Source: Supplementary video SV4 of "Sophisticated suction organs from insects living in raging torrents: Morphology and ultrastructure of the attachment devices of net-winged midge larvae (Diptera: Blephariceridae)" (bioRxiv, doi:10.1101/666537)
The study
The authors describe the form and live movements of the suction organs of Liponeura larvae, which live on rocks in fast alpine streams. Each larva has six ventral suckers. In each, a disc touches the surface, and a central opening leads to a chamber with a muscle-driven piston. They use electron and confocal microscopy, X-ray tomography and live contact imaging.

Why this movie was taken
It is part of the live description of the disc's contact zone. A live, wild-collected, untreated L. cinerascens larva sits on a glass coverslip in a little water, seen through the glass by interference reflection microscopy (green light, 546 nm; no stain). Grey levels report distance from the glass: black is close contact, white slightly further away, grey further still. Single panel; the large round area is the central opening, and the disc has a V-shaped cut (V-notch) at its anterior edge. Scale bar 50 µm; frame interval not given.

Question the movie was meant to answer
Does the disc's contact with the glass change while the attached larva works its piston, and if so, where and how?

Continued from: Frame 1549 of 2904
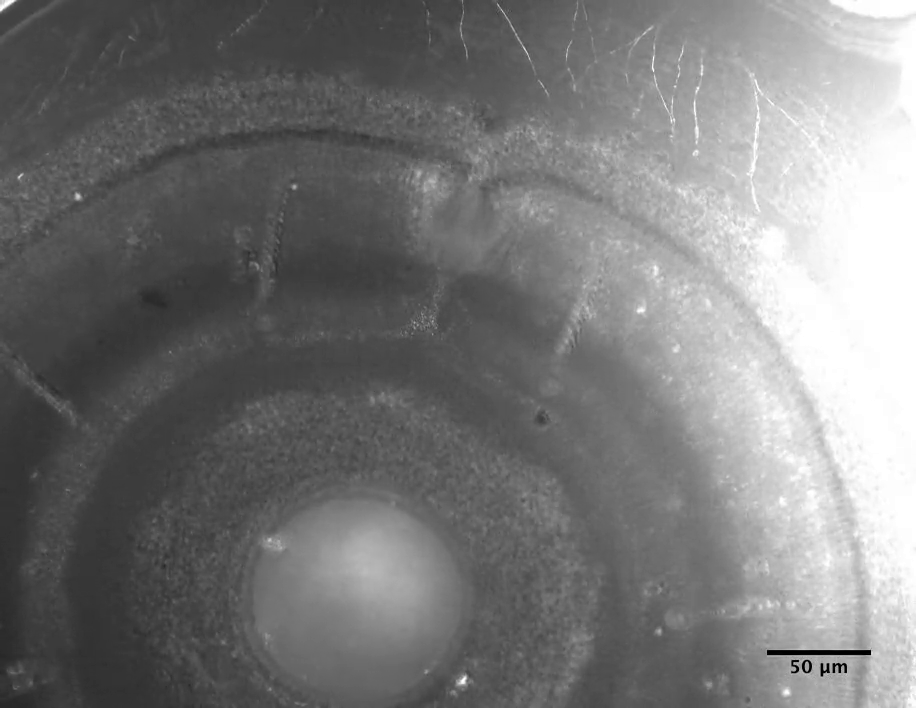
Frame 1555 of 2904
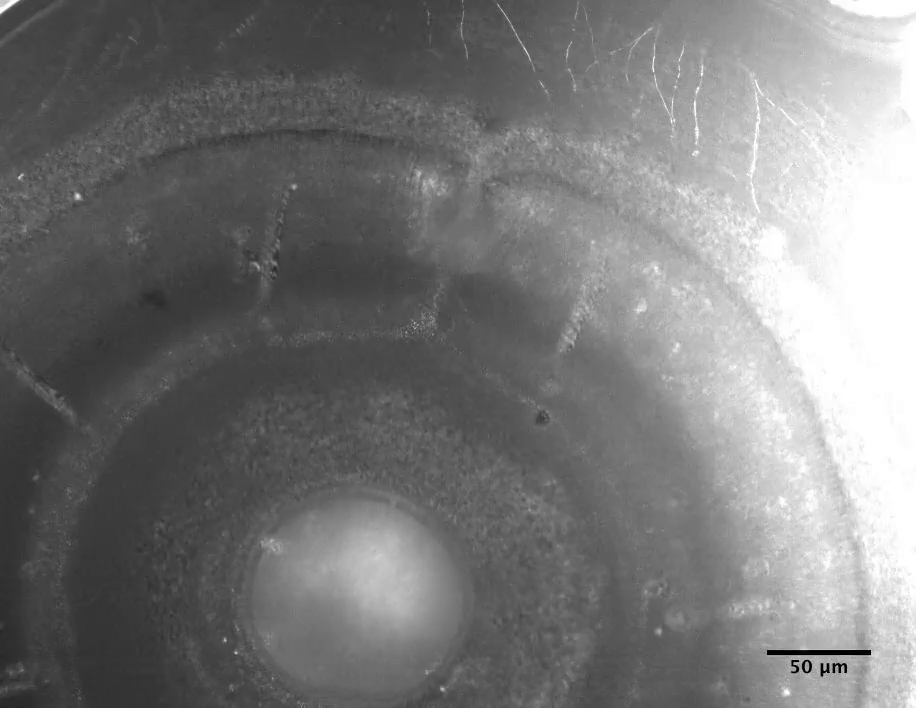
The sucker's central loosening speeds up and spreads over these few frames, almost in place, since the disc barely shifts beside the speck on the glass. The speckled zone's border retreats toward the opening, most clearly on the notch-facing and left sides, leaving its dark points sparser and coarser. Many spine tips and the cuticle between them have probably lifted slightly. Meanwhile the opening's glow brightens and regains mottled structure, which fits a lowering piston, although a pull by the body could also lift the centre.

Farther out, the inner ridge and radial ridges gain crisp speckle while the outside hairs and the speck look unchanged, so refocusing alone is unlikely. These ridges have probably come closer to the glass as the centre lifts. The rim takes part again, as in the earlier loosenings: its dark line thins and pales on both sides of the notch, and the cuticle between the notch lips lightens, perhaps as close contact there weakens. It remains traceable, and the V-notch shows no definite gap, so a break in the seal is not evident.

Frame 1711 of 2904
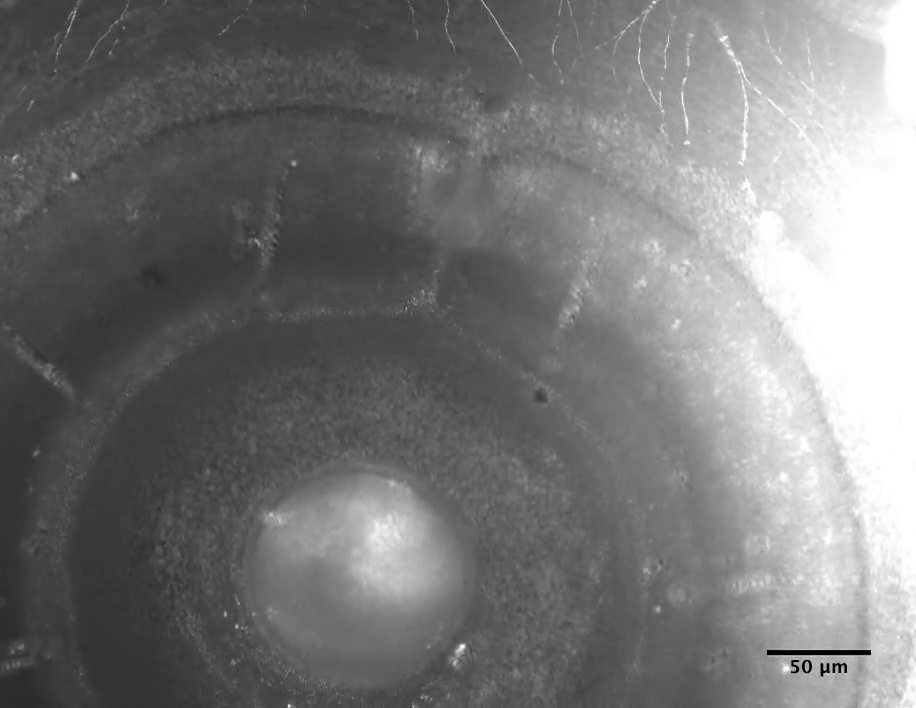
The sucker's central loosening stops spreading while the structure inside the opening comes back into view, probably the piston being lowered. The diffuse glow quickly becomes an off-centre textured patch, and the clump nearest the notch then emerges more slowly at the opening's margin. These are the features that withdrew when inner contact strengthened, so their return reverses that step. The patch sharpens while the speck stays crisp, so refocusing alone is unlikely, although it may contribute to the late sharpening.

The speckled zone persists around the opening as a narrower, fine mixture of dark and white points. Many spine tips therefore probably stay near the glass, and a lowered piston need not empty the zone of contact.

The disc and speck later drift together by about 11 µm toward the notched edge, probably through stage movement. The outside hairs do not keep up: relative to the speck they slip several micrometres backward and sideways, so the body is probably moving back over an anchored sucker. The disc itself shifts only about 1 µm past the speck. The rim remains traceable and the V-notch shows no clear opening.

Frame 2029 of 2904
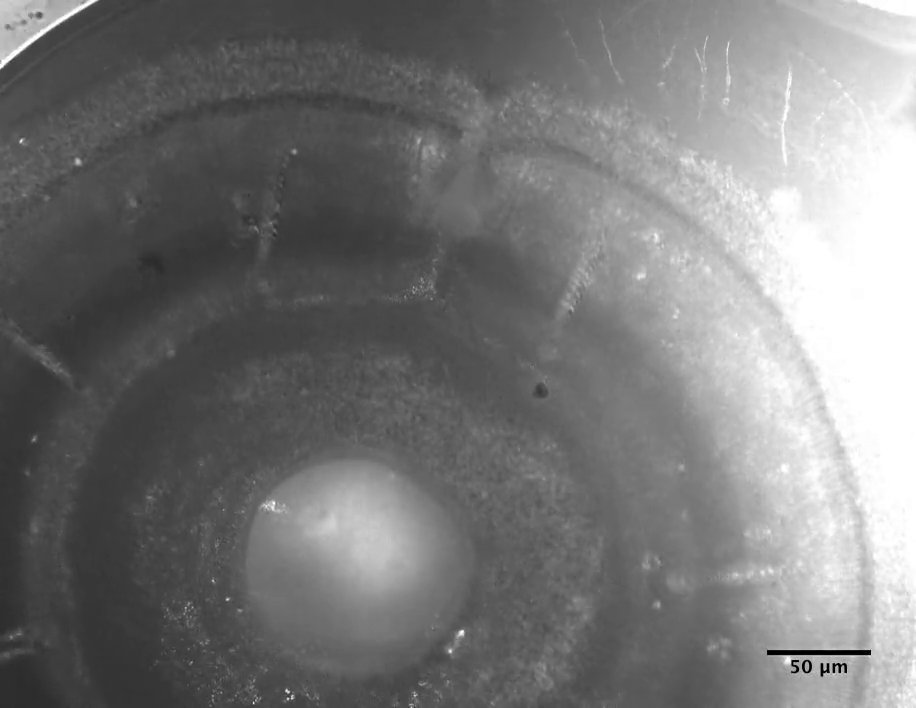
The sucker runs through a fuller grip-and-loosen cycle while the larva's body moves clearly over it. At first the textured structure in the opening, probably the lowered piston, stays in view and the body finishes slipping back. The outside hairs then travel roughly 15 µm forward and a similar distance sideways past the disc, which stays in place beside the speck. Partway through this advance the patch fades quickly to an even grey, as expected of a piston rising. The speckled zone spreads about 7–15 µm outward with a crisp, bright border, while the rim and the radial ridges near the notch turn darker. More of the underside has probably been pressed toward the glass, anchoring the sucker while the body advances.

Release then begins. The pale wedge in the V-notch extends between the two dark lips, which stand several micrometres apart, and the zone's border retreats with them. The opening brightens afterwards and the zone empties most on the left, as in earlier loosenings. Only then does the disc begin to slide.

Notch lifting before a forward step is known in a related larva (PMC8565926); here the parting is small and no wide channel opens. Stored body pull and piston lowering probably both contribute.

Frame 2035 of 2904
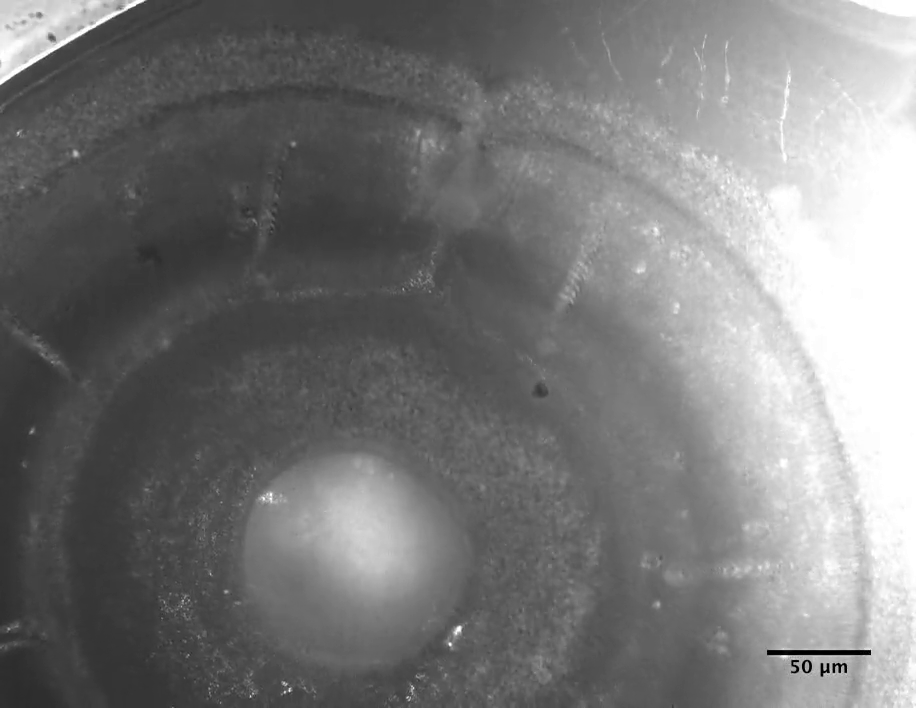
The sucker slides forward while its centre is still loosened: the disc moves about 4 µm toward its notched, anterior edge past the speck, which stays put on the glass. Rim, radial ridges, inner ridge and opening shift nearly together, so the disc travels almost as one piece. As in the earlier, larger slide, weak central contact probably lets the spine tips give way under lateral pull. The outside hairs barely move, having already advanced, but the body edge beyond the disc shifts, so the disc is probably catching up with the body.

Inside the opening, the faint patch smooths into a diffuse glow that brightens further, while the clump at its left margin moves with the disc, suggesting that the piston or chamber roof is still coming lower or tilting. The zone left of the opening is reduced to scattered bright points, so contact there is probably weakest.

The seal region is weakened too: the rim's dark line pales further, and the pale streak between the notch lips persists, with the lips still slightly apart. The rim remains traceable and no wide channel opens, so the disc slides with a loosened but not visibly broken edge.

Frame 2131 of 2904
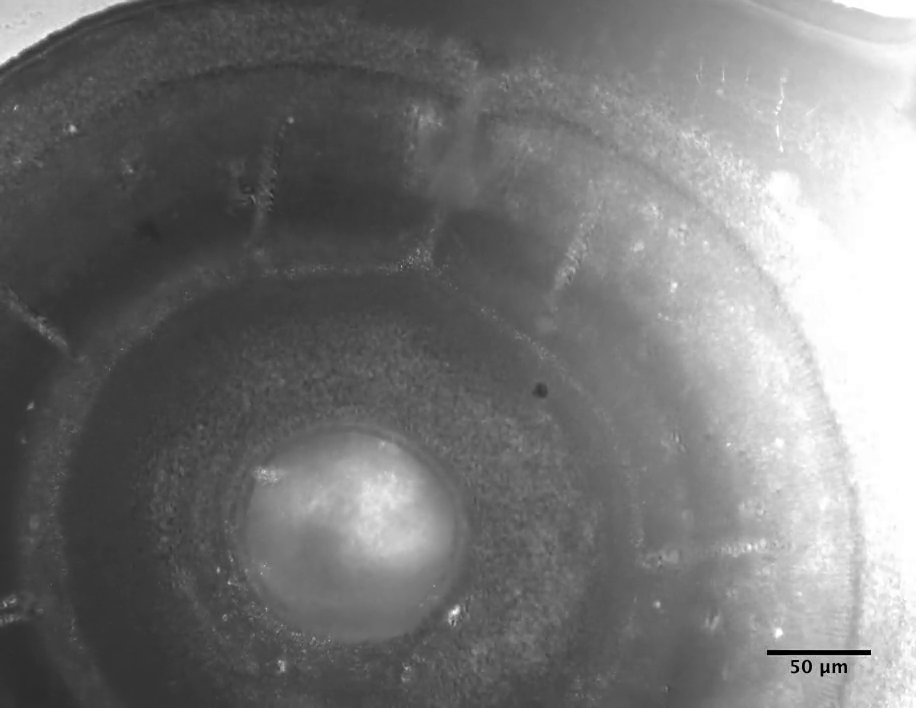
The sucker keeps sliding forward, then slows as contact beside the opening returns. The disc moves another 12 µm or so toward its notched edge past the stationary speck, in two quick steps separated by a pause, then only creeps. Together with the previous notes this makes a step of about 17 µm. Meanwhile the speckled zone refills with fine dark and white points, including left of the opening, where sparse bright speckle fades. Many spine tips have probably settled back near the glass, adding resistance to sliding, although the pull may also have eased.

The recovery is only partial. The glow inside the opening sharpens into an off-centre textured patch, probably the piston's end coming lower, and the zone's outer border retreats by several micrometres while its inner part fills. Spines beside the opening can thus touch the glass with the piston low, but the broad ring seen with a raised piston is absent. Concentric lines appearing around the opening may be folded cuticle or interference from cuticle sloping to the glass. The rim's dark line is the palest so far on the left of the notch, though still traceable. The notch's pale wedge remains distinct, without a wide channel.

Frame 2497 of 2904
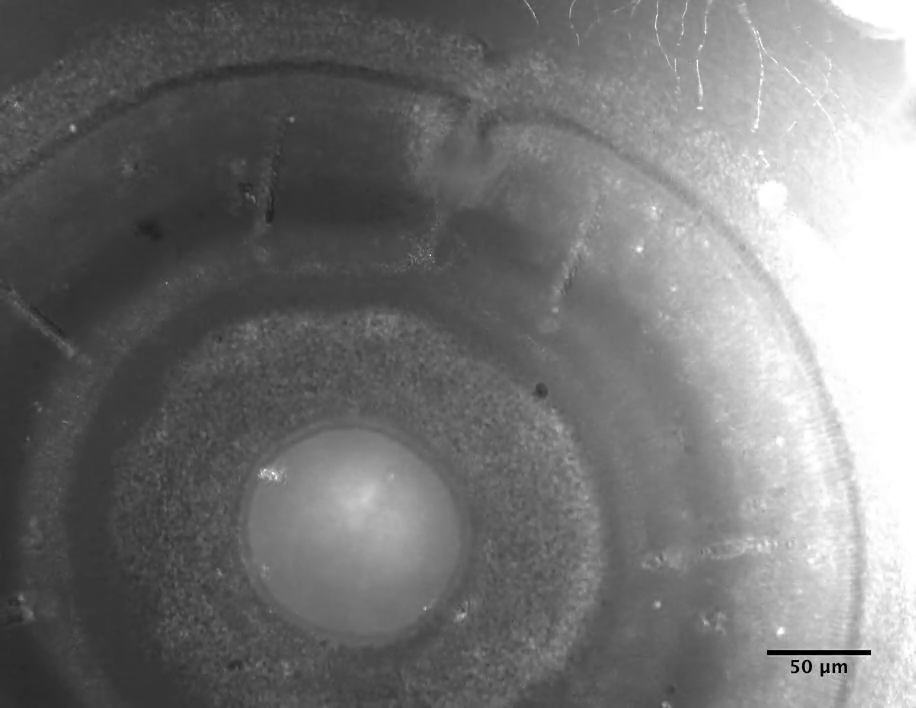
The sucker waits with its piston probably low, then makes another strong grip-strengthening stroke. During the first half, the textured patch in the opening dims and brightens again once, and dips more briefly later, while the narrow speckled zone keeps the same border. As in an earlier partial excursion, small piston movements probably leave contact unchanged. The patch then fades in steps to a diffuse glow, and the clump at the margin opposite the notch dims, as expected of a rising piston. Only near the end of that fade does the speckled zone respond, closing into a dense, crisp-bordered ring that spreads about 6–13 µm farther out, almost to the speck. Many more spine tips have probably been drawn toward the glass, as widely as in the previous strengthening but more slowly.

The rim's line darkens beside the notch and the notch lips close up, as parts of the radial ridges also darken, suggesting closer contact across the disc as well. The outside hairs shift by only a few micrometres, so suction is probably the main cause, though a settling body could add to it. Slight refocusing may sharpen the texture, but cannot explain the ring's spread. The disc does not slide.

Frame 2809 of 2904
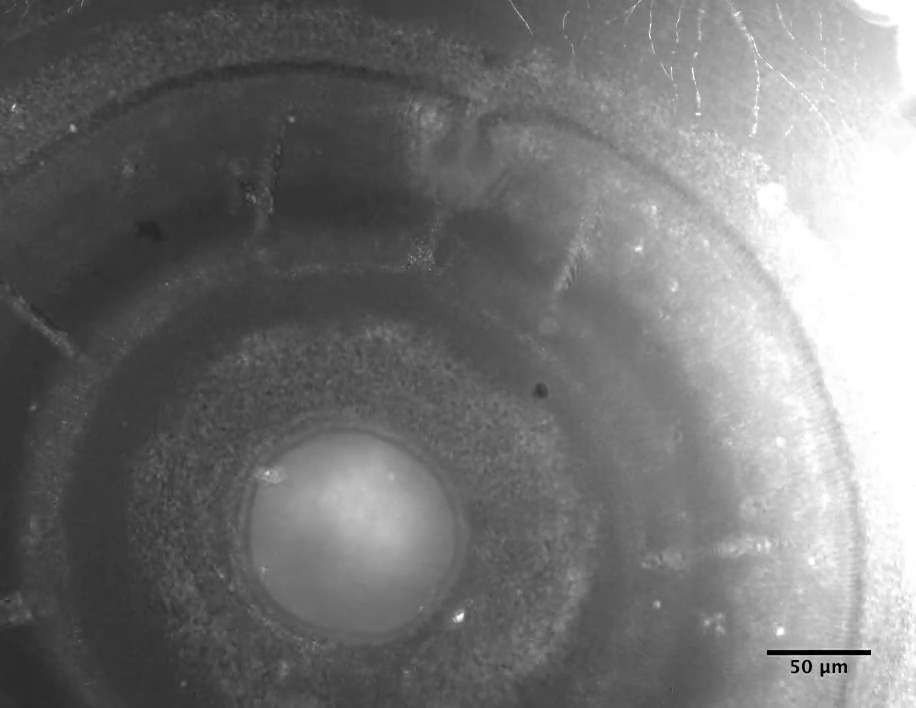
The sucker first tightens its grip a little further, holds it, then loosens over roughly the last sixth of the interval. The speckled ring stays dense and creeps outward by another 3–5 µm while the streaked glow in the opening smooths, as expected of a piston held raised or lifted slightly further.

The ring's border then retreats steadily by about 6–10 µm, pulling back from the speck, and its dark points become sparser. This retreat begins while the opening is at its dimmest, so contact starts to fall before any sign of piston lowering. The opening then brightens, its visible edge tightens and concentric lines appear around it, probably because nearby cuticle now slopes away from the glass. The speck stays sharp, so refocusing alone is unlikely. The glow returns without the textured patch, so full piston lowering is not evident; the outside hairs hardly move during the retreat, so a large body movement is not evident either.

The rim and a radial ridge beside the notch also pale, suggesting weaker contact farther out. The notch's edges look more distinct, but no definite gap opens and the disc does not slide.

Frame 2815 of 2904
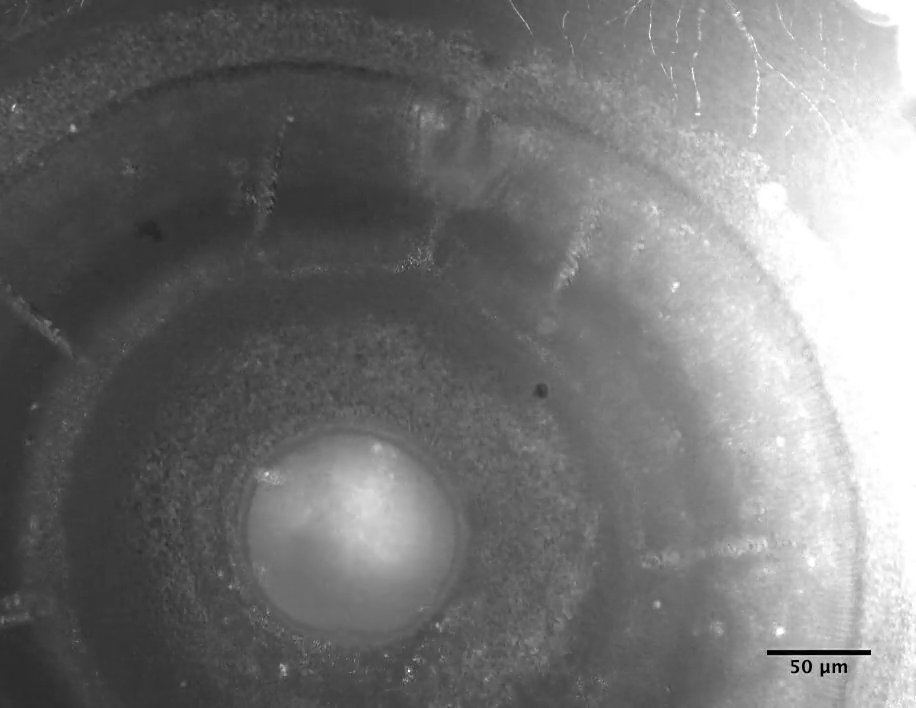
The sucker's central loosening continues and spreads toward the rim over these few frames, now with better evidence that the piston is coming down. The glow inside the opening brightens into a mottled, off-centre patch, and the clump nearest the notch re-emerges at the margin, as in earlier probable lowerings. The speckled zone loses contrast and its border blurs, mainly on the notch-facing side, while scattered bright points appear opposite the notch. Many spine tips have probably lifted slightly, though not evenly around the opening.

The disc does not slide past the speck, and the outside hairs stay sharp and still, so refocusing or a large body movement is unlikely to explain this.

The rim's dark line pales, most strongly just right of the V-notch in this view, and the notch's dark edges give way to a pale, streaked wedge. The cuticle there has probably lifted a little. Similar notch paling came before or during the two large slides, yet here the disc stays put, so lifting the notch lips alone does not make the sucker move. No open channel is resolved, and leakage cannot be judged.

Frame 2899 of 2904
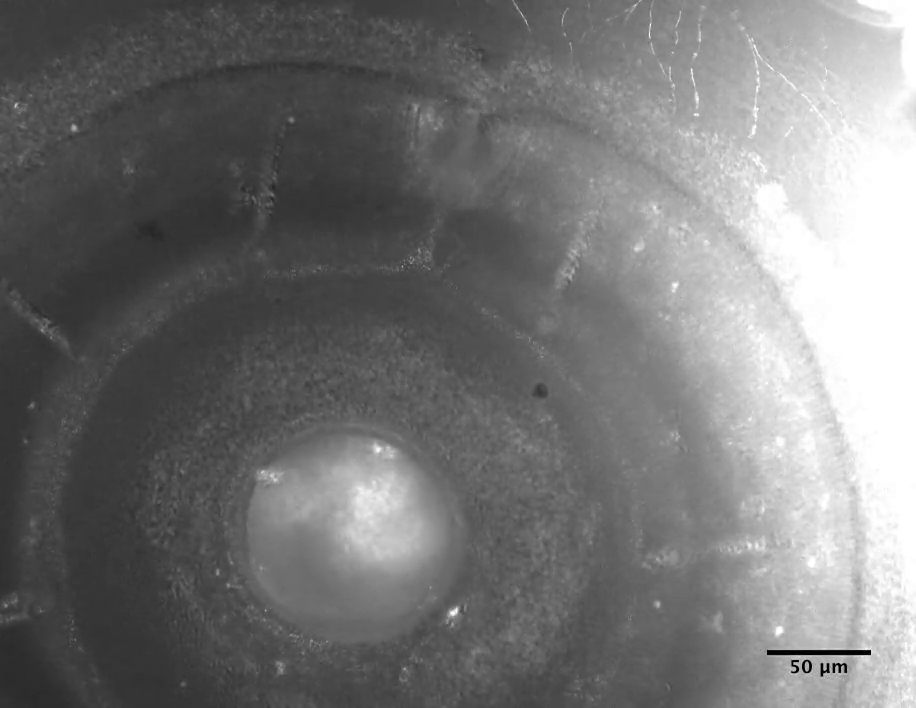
The sucker's piston probably completes its descent early in this interval and is then held low, so the central loosening stops spreading. The glow in the opening sharpens within the first sixth of the interval into the off-centre textured patch. The clump nearest the notch brightens, and another emerges at the margin opposite it, reversing their fading during the earlier grip-strengthening stroke. Little then changes, although both clumps dim slightly at the very end, too little to call a new rise.

The speckled zone keeps a fine, low-contrast mixture of dark and white points, so many spine tips probably remain near the glass, as after the earlier lowering. The disc stays beside the speck, the rim remains traceable, and the pale notch wedge shows no resolved channel.

Across the movie, contact changes mainly around the opening, with weaker changes at the ridges and rim. Piston movement often accompanies these changes, but body pull may contribute, and pressure was never measured.

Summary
The larva holds the glass with a suction disc. Raising the piston should lower chamber pressure and press the cuticle and its spines, probably microtrichia, onto the glass. A speckled zone around the opening reports this inner contact. Frame intervals are unknown, so times are frame numbers.

Contact loosened after about 180 and strengthened by 367, while the body moved forward over the held disc. The cuticle between the notch lips paled near 420, the zone loosened on one side by 433, and the disc slid forward by 451. Contact recovered by 619, held to 805 and loosened by 823. A textured structure in the opening, probably the piston's end, was visible by 1189, withdrew by 1303 as contact strengthened, and returned by 1711 after loosening at 1549–1555.

The body then advanced again over a strongly gripping disc. The notch lips paled and parted slightly after about 2005, the centre loosened by 2029, and the disc slid to 2131. Another strong grip built up by 2497, widened a little more, then loosened by 2815. No detachment was seen.

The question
Yes, contact changes while the structure in the opening, probably the piston, moves. It changes most in the speckled ring around the opening. The ring's outer border lies about 5–15 µm farther out when the opening is evenly grey or diffuse, probably piston raised, than when the textured patch shows, probably piston lowered. The same relation was reported in a related larva (PMC8565926). The rim's dark line also darkens and pales with most cycles, and the notch lips pale at loosenings, but no wide notch channel opens.

The link is not strict. Small piston excursions left the ring unchanged (1189–1303, 2131–2497), and some loosenings began before the opening brightened (433, 1549, 2809). With the piston probably low, dark points returned beside the opening (1189, 2131), but the ring stayed narrow. Body pull and refocusing contribute, and pressure and piston height were not measured.

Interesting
1. The attached disc moved about 35 µm forward overall past the stationary speck, mainly in two steps of about 16–17 µm (433–466, 2026–2110). Before each, the outside hairs had moved well over 10 µm forward over the gripping disc, and the notch lips paled about 10–20 frames before the slide. The larva may lean ahead, partly release, and let the disc catch up without detaching. The slides are fairly certain if the speck is on the glass; with two cases, the sequence is suggestive. Test: track discs, body and notch width against fixed beads while measuring shear force.

2. Contact faded first or most on the side left of the notch in several loosenings (about 190–240, 433, 823, 2029–2035), and that side refilled last. Disc muscles might pull unevenly, or the body might tilt the disc. Confidence is fairly high for the pattern, low for the cause. Test: compare several suckers, left and right, with side-view imaging of the body.

3. The ring spread slowly (1291–1400, 2401–2640) but often lost contact within a few frames (433–451, 805–823, 1549–1555). Draining of trapped water or spine settling could slow attachment. Some losses were slower (2755–2809), so confidence is low to moderate. Test: time both phases at a known frame rate, varying water viscosity and recording piston position.

